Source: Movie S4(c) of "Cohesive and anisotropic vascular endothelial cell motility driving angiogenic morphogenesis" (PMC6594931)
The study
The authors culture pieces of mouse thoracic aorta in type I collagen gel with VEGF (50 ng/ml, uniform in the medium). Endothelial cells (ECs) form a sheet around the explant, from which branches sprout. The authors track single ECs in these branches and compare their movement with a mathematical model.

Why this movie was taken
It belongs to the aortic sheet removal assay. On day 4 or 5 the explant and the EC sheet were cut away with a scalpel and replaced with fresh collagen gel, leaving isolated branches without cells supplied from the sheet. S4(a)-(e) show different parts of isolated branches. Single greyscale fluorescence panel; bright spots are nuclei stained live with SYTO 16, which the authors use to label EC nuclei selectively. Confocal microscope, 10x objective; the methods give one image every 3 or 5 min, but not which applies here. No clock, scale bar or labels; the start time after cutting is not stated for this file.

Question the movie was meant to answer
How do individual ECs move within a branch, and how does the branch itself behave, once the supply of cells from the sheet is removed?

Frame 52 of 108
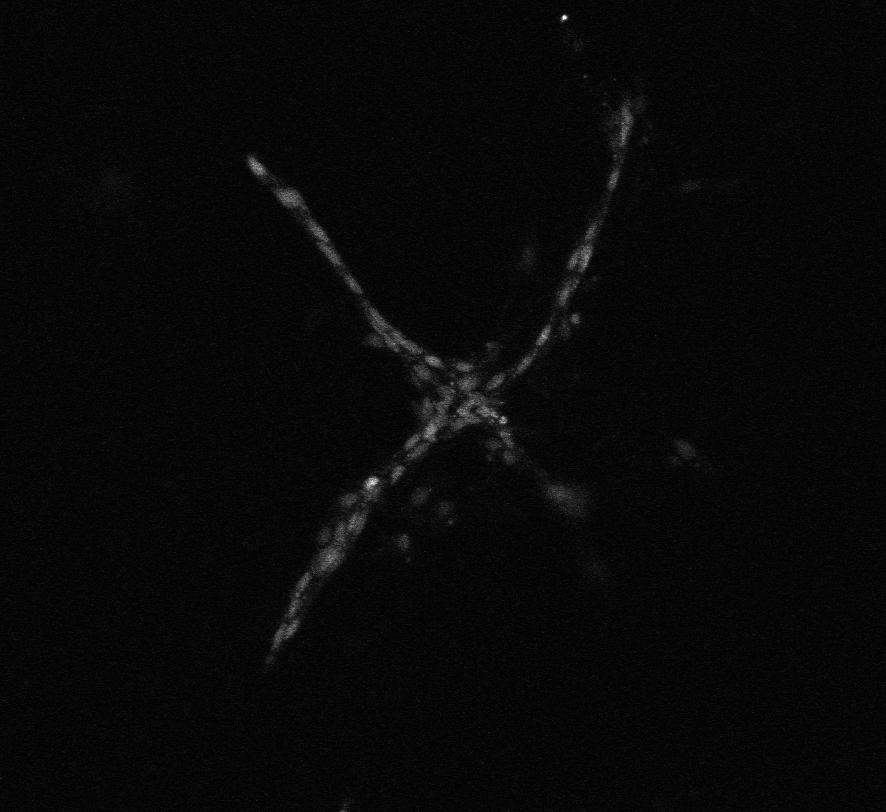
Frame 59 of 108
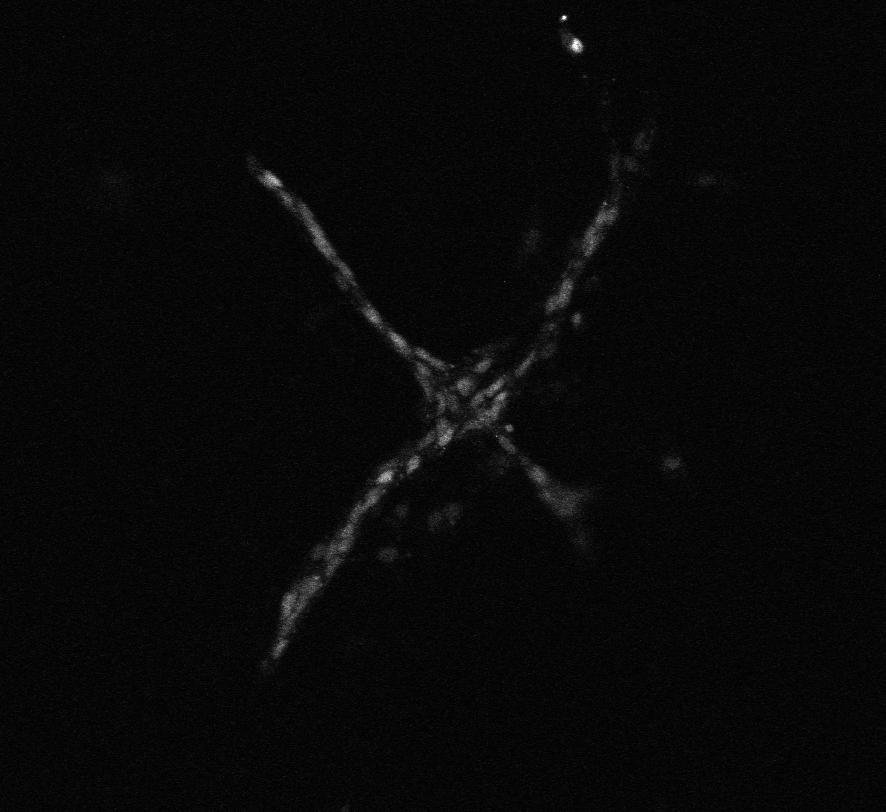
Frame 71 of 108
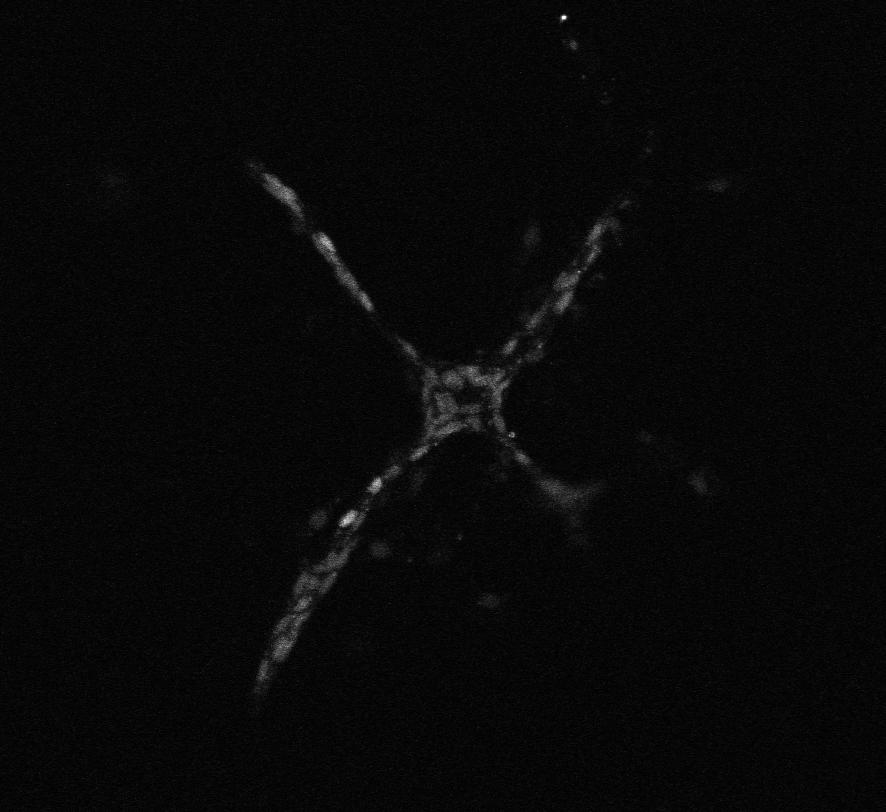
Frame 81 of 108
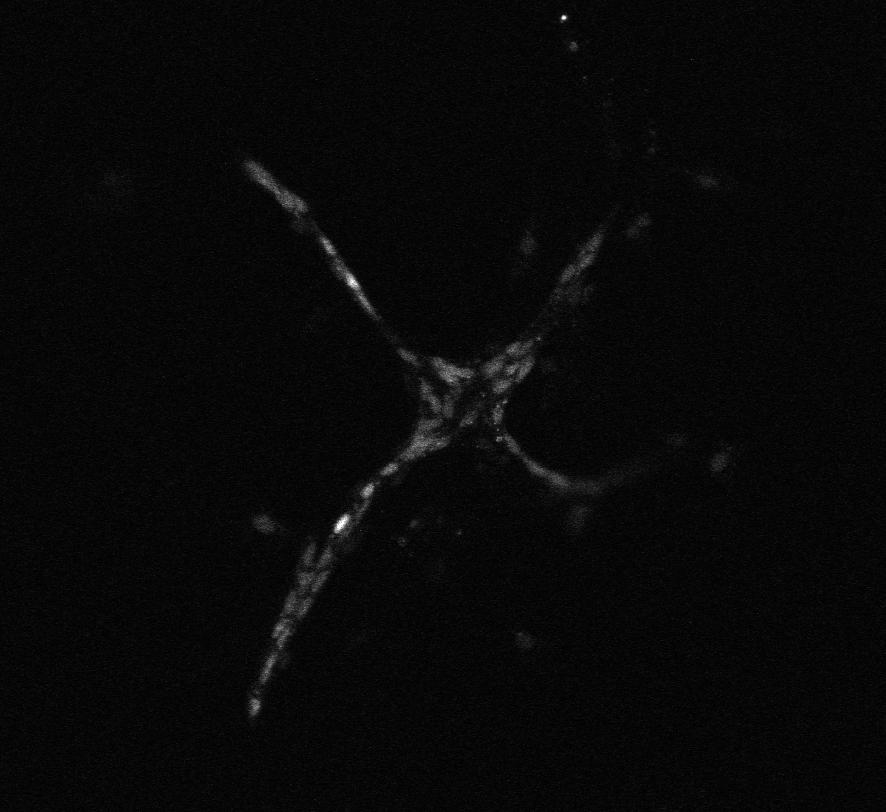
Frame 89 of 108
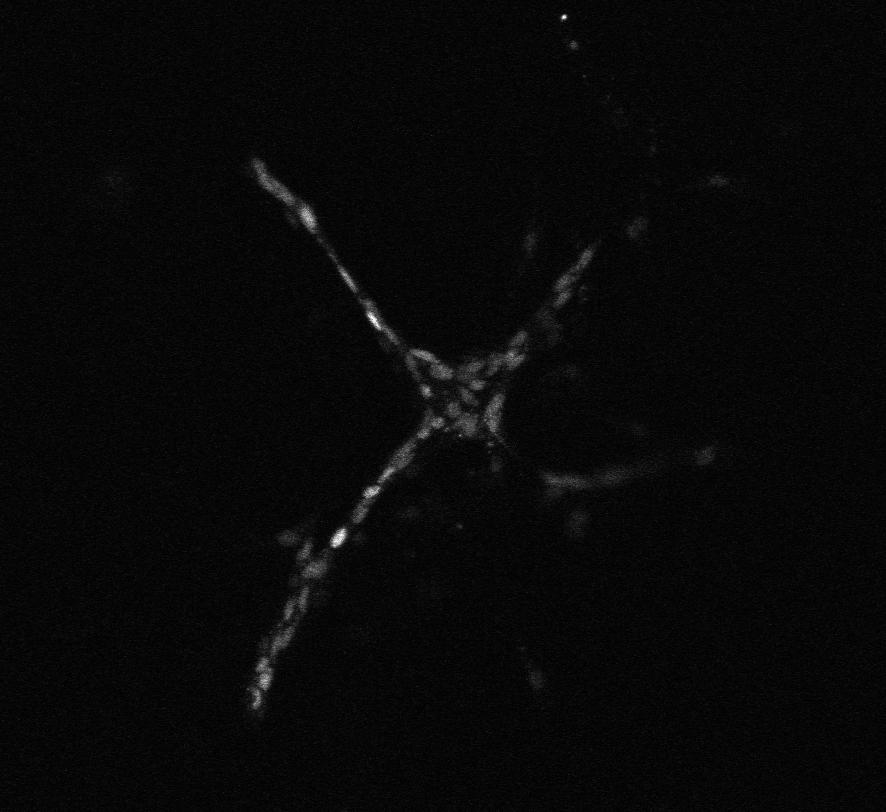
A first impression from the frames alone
The withdrawing long arm leaves a lasting curved line of small bodies along its old track. Seen: as the arm withdraws after about frame 50, small faint specks and a few soft bodies stay along its former curved course. They are visible from frame 56 onward and still form a line at the end, while the arm itself shortens to about half its reach. The short arm, lost earlier, leaves little comparable. Known: regressing vessels can leave empty basement-membrane sleeves, and retracting cells can leave fibres or vesicles. SYTO 16 binds nucleic acid, so the specks probably carry DNA or RNA. Inference: the arm may shed pieces or cells as it detaches, leaving a physical track that later sprouts could reuse. The two arms may therefore be lost in different ways, one clean and one shedding.

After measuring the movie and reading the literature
Withdrawing vessel sprout uncovers a dotted debris trail
When a cut-off vessel sprout pulls back, a line of about ten dye-stained specks stays along its old course; at least four or five were already there before the pull-back, a few could have been left by it, and the brightest flared up only after the sprout had gone.

What caused the specks cannot be tested here: there is no death marker, lineage label, matrix stain or z-stack. What can be tested is whether the trail is real and when its pieces arose.

The trail is real. After the long arm draws back, its former course holds 11 point-like peaks per 10^4 pixels, falling with distance to 0.6 in empty gel. The specks hold their places for tens of frames.

It was not all laid down during withdrawal. Of ten lasting specks, strict tracking follows four to before frame 50: to frames 1, 10, 32 and 44. A fifth joins an older speck across a 3-4 pixel step, and two more may do so. This is weaker than my first judgement that most were older. Three of ten have no earlier record, and two of the four strict cases lie where the arm still was, so the arm may have deposited them before it withdrew. A rounded bright body in the arm at frames 18-24 is followed by fragments that stay beside it, which suggests one source.

The largest body has its own history. Its site is nearly empty at frames 31-39, faintly filled by 49, then brightens more than tenfold in about five frames and collapses by 63 to a lasting remnant. That is about 25 frames after the arm had left. A steady neighbour excludes a global focus jump. A dying cell fits, but one event without a marker does not show it. Two soft bodies on the line move and are best read as cells.

The short arm left no specks, and planted specks of 5 grey levels were recovered on its track in 51 of 60 trials. The contrast between these two arms is therefore not simply poor sensitivity. It is still one arm of each kind, and the long arm carried debris early.

Two other movies contain a clear withdrawal. S4(b) shows about three fixed specks, two with counterparts at frames 35-40; S4(a) shows no dotted line.

The source text as read, Figure 4 and the supplement legends do not mention withdrawal or residue; Fig. S3's panels could not be viewed. Nearest opened work is zebrafish pruning with endothelial apoptosis in 8 of 55 events; islands and sleeves after regression are also known. No sprout re-enters the path here, so a reusable track is untested. I judge this to be partly older debris exposed by withdrawal, with a possible share of fresh deposits and one late flare: ordinary, and of low interest.

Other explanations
(1) The arm sheds pieces while withdrawing: possible for (647,90), one of (650,121)/(652,132), and perhaps (612,78), first seen at 44. Contradicted for (564,18), (583,77) and (605,102), seen earlier, and for (575,45), which flares about 25 frames after the arm left. The arm shedding debris BEFORE withdrawal is compatible with my reading and not excluded. About 25% as the main source.
(2) Migrasomes or retraction-fibre vesicles: cannot be resolved at 10x with a nucleic-acid dye. About 5%.
(3) Basement-membrane sleeve: SYTO 16 would not show it; untested.
(4) Focus: the neighbouring (564,18) stays steady (about 130-150) through the flare, so no global focus jump; one cell moving axially into focus stays possible, about 5-10%.
(5) 'One arm clean, one shedding': the contrast survives the sensitivity check for the short arm, against my first view that it was too weak; but it is one arm of each kind and the long arm had debris early, so two modes of loss are not established.

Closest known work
NEAREST OPENED: PMC6031709 (passages): zebrafish brain vessel pruning, 8 of 55 events with endothelial apoptosis and apoptotic bodies, in longer vessels. Same: death debris with loss of a vessel segment. Differs: in vivo, caspase-3 shown. Left as new: only the setting, an isolated explant sprout in collagen whose persistent specks outline its old course; death itself is not shown here.
PMC3655287 (opened, passages): regression leaves endothelial islands bridged by collagen IV tracks. Differs: adult rat mesentery, fixed tissue, whole cell segments.
PMC6863948 (opened, passages): regressed corneal vessels leave collagen IV sleeves that are not reused. Differs: matrix-stained, weeks, in vivo.
PMC6770602 (opened, keyword search only): pericytes in mouse aortic explants; no debris or withdrawal passage found.
PMC4401640 and PMC9786993 (abstract openings only): regression by endothelial migration; migrasomes on retraction fibres.

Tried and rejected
The first backward tracker slid onto the bright arm and joined neighbours; repeated with a narrow window and local-maximum rule, which lowered my claim from 'mostly older' to 4-5 of 10. Forward tracking of the brightest frame 1-5 specks fails at frame 11-12, when the field shifts. Automatic tip position broke with the mask and was dropped. A flare search in five movies gave 2-73 hits each, largely unspecific, so deaths are not counted. Short-arm peaks at 31-60 include node-edge signal. Frame interval unknown, so no times. Overall brightness falls mildly (8.8 to 8.1).

